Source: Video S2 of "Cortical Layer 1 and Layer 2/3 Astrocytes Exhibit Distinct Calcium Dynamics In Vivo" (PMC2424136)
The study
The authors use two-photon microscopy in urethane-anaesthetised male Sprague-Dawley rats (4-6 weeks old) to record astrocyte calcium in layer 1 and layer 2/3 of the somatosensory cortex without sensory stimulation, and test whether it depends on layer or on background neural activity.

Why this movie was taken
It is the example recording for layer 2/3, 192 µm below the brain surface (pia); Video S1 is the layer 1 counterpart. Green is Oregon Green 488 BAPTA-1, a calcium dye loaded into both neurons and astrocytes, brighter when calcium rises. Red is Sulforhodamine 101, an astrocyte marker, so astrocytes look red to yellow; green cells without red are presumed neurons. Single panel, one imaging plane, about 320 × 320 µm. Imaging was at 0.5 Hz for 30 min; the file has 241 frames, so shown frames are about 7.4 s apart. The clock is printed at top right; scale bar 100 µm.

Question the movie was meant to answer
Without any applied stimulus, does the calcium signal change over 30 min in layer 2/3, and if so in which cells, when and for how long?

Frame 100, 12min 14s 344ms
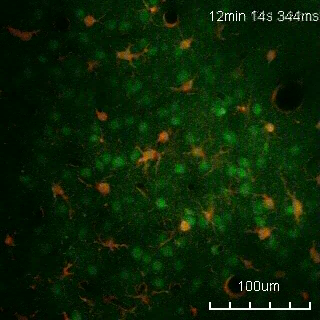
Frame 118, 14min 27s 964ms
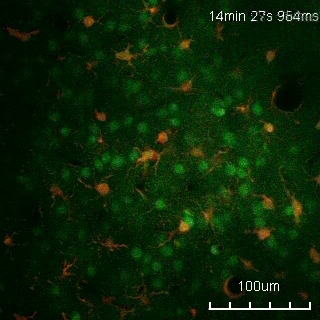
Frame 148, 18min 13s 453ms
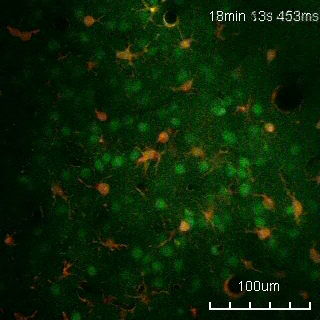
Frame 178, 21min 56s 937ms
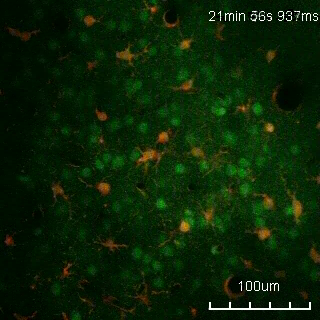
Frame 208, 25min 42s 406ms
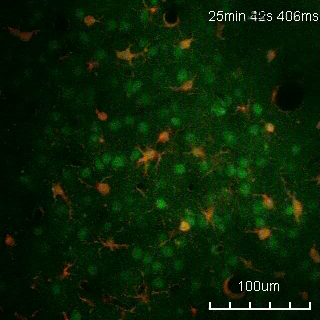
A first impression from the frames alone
Very slow sequential recruitment of a neighbouring astrocyte along a vessel contact. Calcium rose in turn in the upper body (17 min 34 s), the endfoot (17 min 49 s), the thin process (from 17 min 57 s) and the lower body (jump at 18 min 57 s, about 75%). The two bodies are about 48 µm apart and their onset and jump about 80 s apart, so the apparent straight-line speed is about 0.6 µm/s. From other work, intercellular astrocyte waves usually travel several to tens of µm/s. Inference: this may be stepwise recruitment with a long wait at the endfoot or process, or two cells answering a slow shared input, rather than an ordinary wave.

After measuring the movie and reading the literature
One slow astrocyte sequence beside a blood vessel
In one resting rat, calcium rose in an astrocyte, then in the sheath of a blood vessel it touches, and then, weakly and about a minute later strongly, in a second astrocyte by the same vessel; this full sequence happened in one of three vessel-sheath events.

The full sequence occurred once: in 1 of 3 vessel-sheath events, in one astrocyte pair of one recording. Its cause was not tested, and no fill, gap-junction block or purinergic block can be done on these files. Within those limits the event is real. Calcium rose in a small perivascular astrocyte, then around the neighbouring vessel, then in an astrocyte below that sends a process to the same vessel. Motion, repeated frames, codec refresh and field-wide brightening do not explain it.

The first reading needs one correction. The lower cell did not stay silent for 80 s. It began a low ramp within about a frame of the ring, 15-22 s after the upper soma, and jumped to about 80% at frame 154. The jump is secure. The ramp is small: 3 of 10 other astrocyte somata drifted by 13-15% in the same window, and the lower trace wanders at other times. The authors' 2 s trace in Figure S1 nevertheless shows the same ramp and jump. The figure of 0.6 um/s is the time to a somatic surge, not the speed of a front.

The upper soma led the ring in 3 of 3 ring events, but only 3 of about 9 upper surges reached the ring. Ring elevations of about 37 and 22 s left the lower soma quiet; the third, about 90 s and also the strongest, accompanied its surge. One success and two failures cannot separate duration, strength and chance. A faint tissue glow drifted from upper toward lower territory, but a drift toward the vessel also occurred in the two failed events, and the last part may be blur from the lower soma.

Slow local spread with a delayed somatic response fits best (about 45%, inferred). Shared local input is close behind (30%): a third nearby astrocyte also rose weakly and all signals ended nearly together. Coincidence (15%) remains because the shift test (p=0.0045) rests on one surge in a pair chosen afterwards. Vessel narrowing is neither established nor excluded. In layer 1, neither of two long surges in a pair 33 um apart was followed by a long surge in the partner.

The source paper plots both somata; the passages read do not discuss their order, the sheath or a route, though they suggest gap junctions or a circulating ligand for synchronous pairs. The nearest opened paper shows neighbours responding over minutes, with Cx43 involved, in cortical slices; conditional passage to the soma is published in hippocampus. What remains new is a single spontaneous in vivo example with a vessel sheath active between the cells. It is a lead for filled cells, faster imaging and many events.

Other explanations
1. Shared slow local input (circulating ligand, transmitter) reaching cells with different delays: ~30%. For: astrocyte 3 of Fig S1 has a small surge at ~18.7 min; 3 of 10 other somata drift up 0.13-0.15; tissue glow; all ends within a few frames. Against: ordered onset, rise confined to ~60 um.
2. Coincidence of two intrinsic surges: ~15%. For: one lower surge only, pair chosen afterwards, ring on in 20 of 241 frames. Against: ramp begins near ring onset and the surge ends with it.
3. The early ramp is scattered or out-of-focus light, and only the jump is real: ~5%. For: local annulus itself rises 0.05-0.15. Against: z 4-9 after subtraction, ramp in Fig S1.
4. Vessel narrowing as cause: ~5%. A brightness-threshold lumen width fell from ~9.6 to 8.4 px at f149-151, and half-max inner radius by ~0.4 um in green and ~0.3 in red. Ring brightening and bleed-through could produce this; not excluded.

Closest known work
Nearest: PMC11062919 (opened, Cahill 2024): stimulating one cortical astrocyte raises calcium in neighbours over minutes, with Cx43 involved and no visible wavefront. Differs: slices, uncaging, no vessel contact.
PMC11089000 (opened, Rupprecht 2024): process signals reach the soma slowly and conditionally, some fading before it. Differs: within a cell, awake hippocampus, seconds.
PMC387267 (opened, Hirase 2004): juvenile rat cortex in vivo; 10-100 s correlograms and visible propagation in individual experiments; its discussion says unprovoked activity does not spread as an intercellular wave. Differs: no endfoot route or pair timing.
PMC2424136 (opened, source): the same two soma traces.
PMC7758506 (endfoot signals during hyperemia) and PMC5640625 (culture waves by gap junction and ATP): listing only.
Left as new: one spontaneous in vivo example with a vessel sheath active between two somata, and two sheath events without the second cell.

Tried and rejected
Rejected: repeated frames, codec refresh at f145/f154, motion, field-wide brightening. Looked for and absent: lower-soma recruitment in ring events 1 and 2 (0 of 2); sustained recruitment in the layer 1 pair (0 of 2). Left open: vessel narrowing, ring ownership, fine timing of the thin process (event 3 z mostly below 3, peak 3.4), duration against amplitude. Joint blips in layer 1 at f31 and f57 argue for some shared input there.

